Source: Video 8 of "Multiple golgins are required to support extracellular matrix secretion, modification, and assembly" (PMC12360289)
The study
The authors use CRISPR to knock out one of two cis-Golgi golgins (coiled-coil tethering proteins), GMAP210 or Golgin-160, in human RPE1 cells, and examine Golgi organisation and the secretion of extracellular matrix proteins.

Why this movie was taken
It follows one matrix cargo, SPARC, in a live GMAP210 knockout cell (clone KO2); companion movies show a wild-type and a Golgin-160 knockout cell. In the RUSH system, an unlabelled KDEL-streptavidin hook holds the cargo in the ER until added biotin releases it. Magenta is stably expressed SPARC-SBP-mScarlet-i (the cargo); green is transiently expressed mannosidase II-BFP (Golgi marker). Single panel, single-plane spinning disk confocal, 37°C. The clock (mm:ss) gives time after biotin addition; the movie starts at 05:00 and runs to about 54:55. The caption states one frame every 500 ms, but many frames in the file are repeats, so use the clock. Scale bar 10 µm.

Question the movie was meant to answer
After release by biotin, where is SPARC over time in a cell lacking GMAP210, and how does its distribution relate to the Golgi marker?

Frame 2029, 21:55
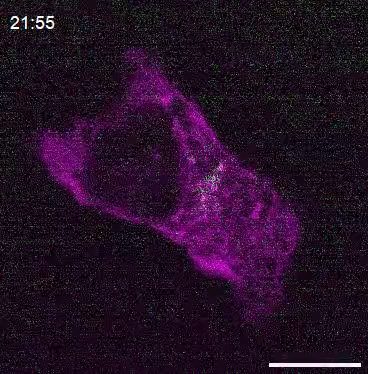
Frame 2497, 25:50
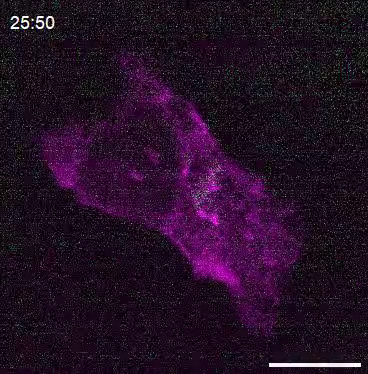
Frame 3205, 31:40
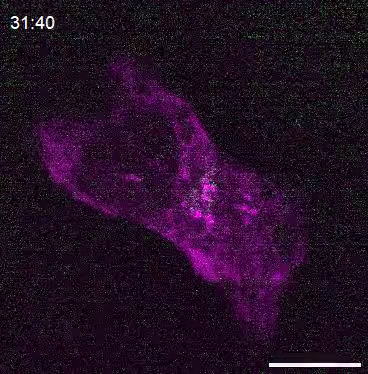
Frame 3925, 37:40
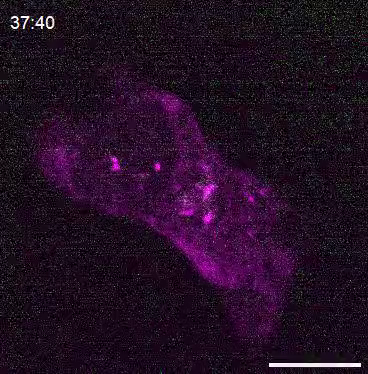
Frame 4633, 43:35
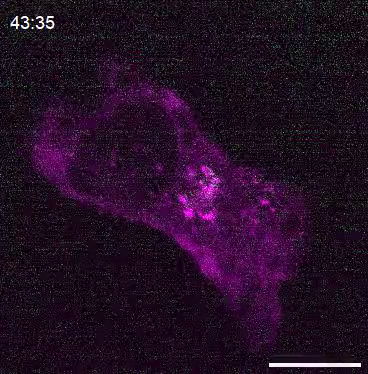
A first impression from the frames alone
SPARC collects in compact elements at the mannosidase II-poor end of the Golgi and stays there for many minutes before the enzyme-rich region fills. Seen: from about 23-26 min the brightest SPARC is a 2-3 µm element at the end of the array where mannosidase II is weak. By 30:40 it is resolved as two compact bodies, which stay at that end until about 40 min while neighbouring enzyme-bearing membrane fills unevenly. Known: GMAP210 is a cis-Golgi tether. Inference: cargo may pause in intermediate-compartment or cis-Golgi membranes that are inefficiently tethered to or mixed with enzyme-bearing cisternae. This would be a post-arrival, intra-Golgi delay that first-arrival timing would miss. Alternatives are normal cis-to-medial offset, or cisternae low in the transient mannosidase II-BFP.

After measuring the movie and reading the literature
Cargo lingers beside Golgi enzyme, knockout or not
In one cell lacking the golgin GMAP210, two bright cargo spots sit for over 20 minutes at an enzyme-poor end of the Golgi, but long-lived enzyme-poor cargo spots also occur in both normal cells examined, so the movie gives no evidence that losing GMAP210 causes them.

After release from the ER, cargo must enter the Golgi and mix with membranes holding enzymes such as mannosidase II. The first reader saw SPARC sitting for many minutes at an enzyme-poor Golgi end in a cell without the cis-Golgi tether GMAP210, and suggested a delay after arrival. The decisive tests, cis and ERGIC markers, rescue, and more cells, are not available. There is one cell per genotype and cargo.

The two bodies are real. They are resolved from about 25 min and followed to about 48 min, standing at least 1.68 times above their surroundings. Mannosidase II in them is about 0.45 of the Golgi's bright level. It is still above a bright ER sheet, which gives essentially none, and that end of the array carried enzyme before cargo came. They look like enzyme-poor Golgi; that identity is inferred.

The timing claim holds only in part. The upper, enzyme-positive arm fills together with the bodies, and only the middle of the array lags by several minutes.

The controls speak against a GMAP210 cause. In the wild-type SPARC cell a band of cargo lies 0.3-1 µm beside the enzyme band from 22 to 44 min, with a larger shift than here (6-7 against 2-5 px). The same peak-linking test finds lasting enzyme-poor cargo peaks in all five movies: 2 of 10 tracks here, 5 of 11 in wild-type SPARC, 3 of 27 in wild-type biglycan, 6 of 22 in knockout biglycan, 6 of 19 in Golgin-160 knockout SPARC. Offsets point in different directions, so one fixed colour misalignment is unlikely.

Against this reading, the tracks here last 31 and 26 min, while the longest in wild-type SPARC is 19 min in a movie that allows about 23 min after arrival. Wild-type biglycan has one of 25 min but few overall. Wild-type peaks are partly maxima along a ribbon, not separate end bodies. A genotype difference in dwell or shape is therefore untested rather than excluded.

The paper reports SPARC adjacent to and then over mannosidase II in each genotype (Fig. S5C), and Fig. 7B shows these bodies without comment. Transit times there do not differ significantly, although fewer knockout cells make carriers. GMAP-210 depletion is known to slow early transport of another cargo. A lasting bright site also does not show that molecules pause.

Verdict: a true, ordinary cargo-enzyme offset, mostly visible in the source paper. What is left is an unreported duration in one cell.

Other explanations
(1) GMAP210-dependent post-arrival arrest in poorly tethered intermediate-compartment/cis membranes, about 8%. For: GMAP-210 depletion delays VSVG both ER-to-ERGIC and ERGIC-to-Golgi (PMC4406126); the tracks here are longer than the longest poor track in WT SPARC (truncated movie). Against: enzyme-poor lasting peaks in 2 of 2 WT cells; ER-Golgi and Golgi transit times ns in Fig. 7D; bodies hold some ManII.
(2) Dilated or fragmented enzyme-poor cisternae special to the knockout, about 11%. For: compact shape; the paper's tomography of dilated, fragmented Golgi. Against: no marker or EM of this cell; not separable from ordinary variation.
(3) Perinuclear copies of the paper's stable ManII-negative puncta, about 6%. Against: ManII above brightness-nearer ER null; position on the original array.
Artefacts: one fixed colour misregistration is unlikely, because offset directions differ between movies and the WT peaks coincide at 20.5 min before separating, though an early R peak may be ER; a small contribution is not excluded. BFP bleaching and noise exaggerate 'ManII-poor'. No splicing evident in the sampled frames.

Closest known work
Nearest: PMC12360289 (opened; the source): same adjacent-then-overlapping sequence in every genotype, bodies visible unremarked in Fig. 7B; left as new is only how long such sites last, in single cells. PMC4406126 (opened, passages): GMAP-210 depletion slows VSVG to the ERGIC and from ERGIC to Golgi; different cargo and cells, no enzyme-poor Golgi bodies described in the passages read. PMC6294550 (opened, passages): RUSH cargo and enzymes in nocodazole ministacks can occupy different lateral zones, mCherry-GPI staying >30 min; HeLa, super-resolution, no golgin loss. PMC6504898 (search abstract only): yeast cargo stays in maturing cisternae.

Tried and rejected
Single fixed colour shift: rejected as sole cause, directions differ. Bleed-through: rejected by ER-sheet null, less cleanly by the dimmer peripheral peaks. Enzyme-poor-first filling: not upheld, upper arm fills together with bodies. Genotype specificity by the same peak-linking in five movies: not upheld, poor lasting peaks in both WT cells; linking may swap neighbouring peaks in dense ribbons, and two Golgin-160 KO tracks begin at 10-14 min, before Golgi arrival, so that count is inflated by pre-Golgi puncta. Literature searches gave no report of cargo held in enzyme-poor bodies after GMAP210 loss; paywalled work not reachable.

